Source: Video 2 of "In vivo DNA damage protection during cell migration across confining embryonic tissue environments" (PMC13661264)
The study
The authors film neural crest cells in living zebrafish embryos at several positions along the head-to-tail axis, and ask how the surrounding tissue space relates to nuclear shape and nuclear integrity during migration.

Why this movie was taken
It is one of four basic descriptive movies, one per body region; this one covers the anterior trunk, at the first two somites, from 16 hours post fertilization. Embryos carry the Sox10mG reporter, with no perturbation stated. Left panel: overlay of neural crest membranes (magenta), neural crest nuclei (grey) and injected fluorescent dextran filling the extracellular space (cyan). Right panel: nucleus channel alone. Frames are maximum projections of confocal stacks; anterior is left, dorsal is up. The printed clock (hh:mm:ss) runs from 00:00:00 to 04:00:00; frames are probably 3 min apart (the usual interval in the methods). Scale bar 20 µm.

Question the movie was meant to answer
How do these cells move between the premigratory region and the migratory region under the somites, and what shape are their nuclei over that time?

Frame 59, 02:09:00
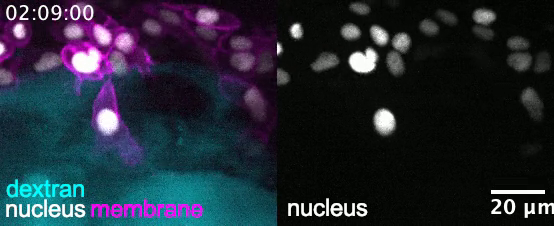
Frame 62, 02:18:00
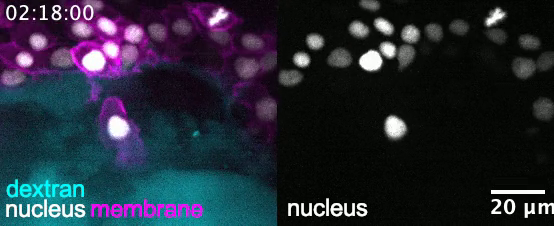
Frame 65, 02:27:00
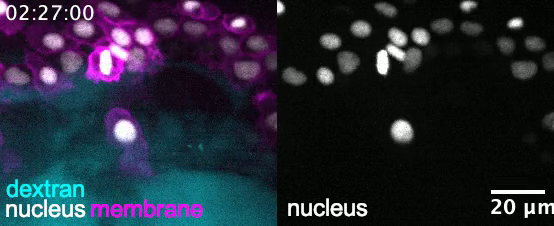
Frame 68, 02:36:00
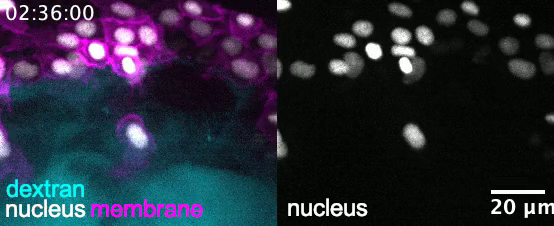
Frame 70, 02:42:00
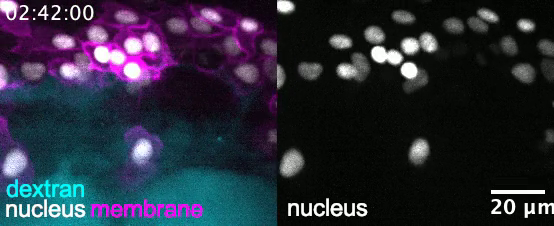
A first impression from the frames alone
A cell stops its ventral outreach, divides, and its posterior daughter later leaves. Seen: the bright cluster cell keeps a ventral process from about 02:03 to 02:18, loses it on entering mitosis, and separates its chromatin by 02:30. The posterior daughter can be followed plausibly as the lowest bright nucleus of the cluster through 02:42, 03:06, 03:30 and 03:51. It appears to be the one that exits at 03:54-04:00. The notes did not make this lineage link. Known: in more posterior trunk most followers divide before migrating [PMC9129880]. Inference: the two daughters may inherit unequal chances to leave, because the posterior-ventral one sits at the exit while its sister stays behind. Ventral polarity may also survive mitosis.

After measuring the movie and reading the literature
Crest cell divides first; one daughter leaves later
In one filmed case, a zebrafish neural crest cell drew back a ventral process, divided, and about 80 minutes later its tail-side daughter left, although the mother's process had been nearer the daughter that stayed.

The test that the interpretation needs, many sister pairs tracked in 3D, cannot be run on these projections. The one test possible here came out against it.

What is seen (one lineage). A bright premigratory crest cell lies behind the departing leader. It shows small ventral spikes at about 02:00 and a thin process about 15 um long from 02:09 to 02:18. At 02:21 this shrinks to a stub as the cell rounds; a metaphase plate follows at 02:24-02:27 and chromatin is apart at 02:30. That is ordinary loss of protrusions at mitosis. The posterior daughter can be followed to frame 94 and is the cell that leaves at 03:51-04:00, 81-90 min after anaphase; 14 of 14 linking settings agree. One linker broke at frame 95 by splitting the elongated nucleus, which by eye is a single object. The sister is still in the cluster when the film ends, so it may leave later. A swap hidden by projection stays possible but unlikely.

What fails. The idea was that the daughter nearer the mother's process leaves first. Shifted by neighbour drift, the process tip is nearer the daughter that stays in 6 of 6 combinations, 2-6 px against 20-29 px; an earlier drift estimate gives 8 against 18 px. Neighbours drift unequally, so the exact distance is uncertain but not its sign. The first renewed ventral processes, at frames 71-77, also arise on the anterior side and retract, though a second bright cell adjoins there and could own them.

A dim crest cell, followed without division from frame 41 to 89, enters under the somite before the bright daughter. It does not itself show division before migration.

Other movies: clear support in 0 of 3. In Video 4 the posterior daughter protrudes first on the side of the mother's process, which favours the idea, but its nucleus enters, withdraws, and the sister is deeper by frame 64. In Video 3 the daughter beside the exit turns anteriorly and rejoins the dorsal cells while a dim cell enters. Video 5 was only sampled.

Known: 90% of trunk followers divide before migrating (PMC9129880). Dividing followers are often overtaken, 19/30, and show no front-daughter bias (PMC4893160). The source paper's text and legends do not discuss this; its main figure images could not be opened. What remains is one example at the first two somites. Why that daughter left is untested.

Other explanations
(a) Inherited ventral polarity: about 3%. For: Video 4, where the mother has a posterior process (frames 16-18) and the posterior daughter protrudes on that side by frame 28, within about 10 min of anaphase, its sister only at about frame 38. Against: here the process is nearer the staying daughter in 6 of 6 combinations; in Video 4 the posterior nucleus enters at frames 32-34, is withdrawn by 36-42, and its sister is deeper at frame 64. 0 of 2 lineages support it clearly. (b) Position near the exit decides: cannot tell. For: here the posterior-ventral daughter leaves (1 of 1). Against: Video 3, where the daughter beside the leader's exit turns anteriorly and rejoins the dorsal cells. (c) Asymmetric leader-progenitor division: about 5%. For: the leaver looks smaller at frames 81-88 (bright area ~160-200 vs ~230-265 px). Against: equal at birth; a leader is already out; the smaller one goes first; nuclei are clipped, so areas are unsafe. (d) Identity swap in the cluster: about 4%; against it, 14 of 14 settings agree, but all use the same projection and so are not independent. (e) Display, splice or focus artefact: below 1%; no repeated frames after the title card.

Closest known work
Nearest: PMC9129880 (opened at passages): 90% of zebrafish trunk followers divide then migrate, starting in G1; 86% of leaders migrate then divide; follower progenitors divide symmetrically. Same: order of division and exit, same Sox10:mG reporter from 16 hpf. Differs: sister exit order relative to the mother's process not reported in passages read. PMC4893160 (opened at passages): crest cells stall before dividing; dividing followers are often overtaken by non-dividing neighbours (19/30); front daughter of a leader leads (16/19), follower divisions show no such bias. Same: stall and overtaking; differs: those cells are migrating, this one premigratory. PMC9214262 (opened at passages): leader's distal daughter keeps leader identity; followers symmetric; a different division. PMC7619237 (abstract only): isomorphic divisions keep shape through mitosis; here the cell visibly rounds. Left as new: one example at the first two somites in which the staying daughter is the one nearer the mother's former process.

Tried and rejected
A low-threshold segmentation merged bright and dim nuclei and mis-tracked the mother, and for frames 67-77 gave the same object for leaver and dim cell; replaced by bright-only linking. Dextran phase correlation gave implausible drift; neighbour nuclei were used instead, but they disagree among themselves (2.7 to 11.3 px over frames 62-66), so all values were tried. The automatic process-tip measure is contaminated by the dim cell after about frame 76 and was not used there. Sister area and brightness were not relied on because nuclei are clipped at 255. Not possible: 3D tracking, shorter intervals, many divisions.

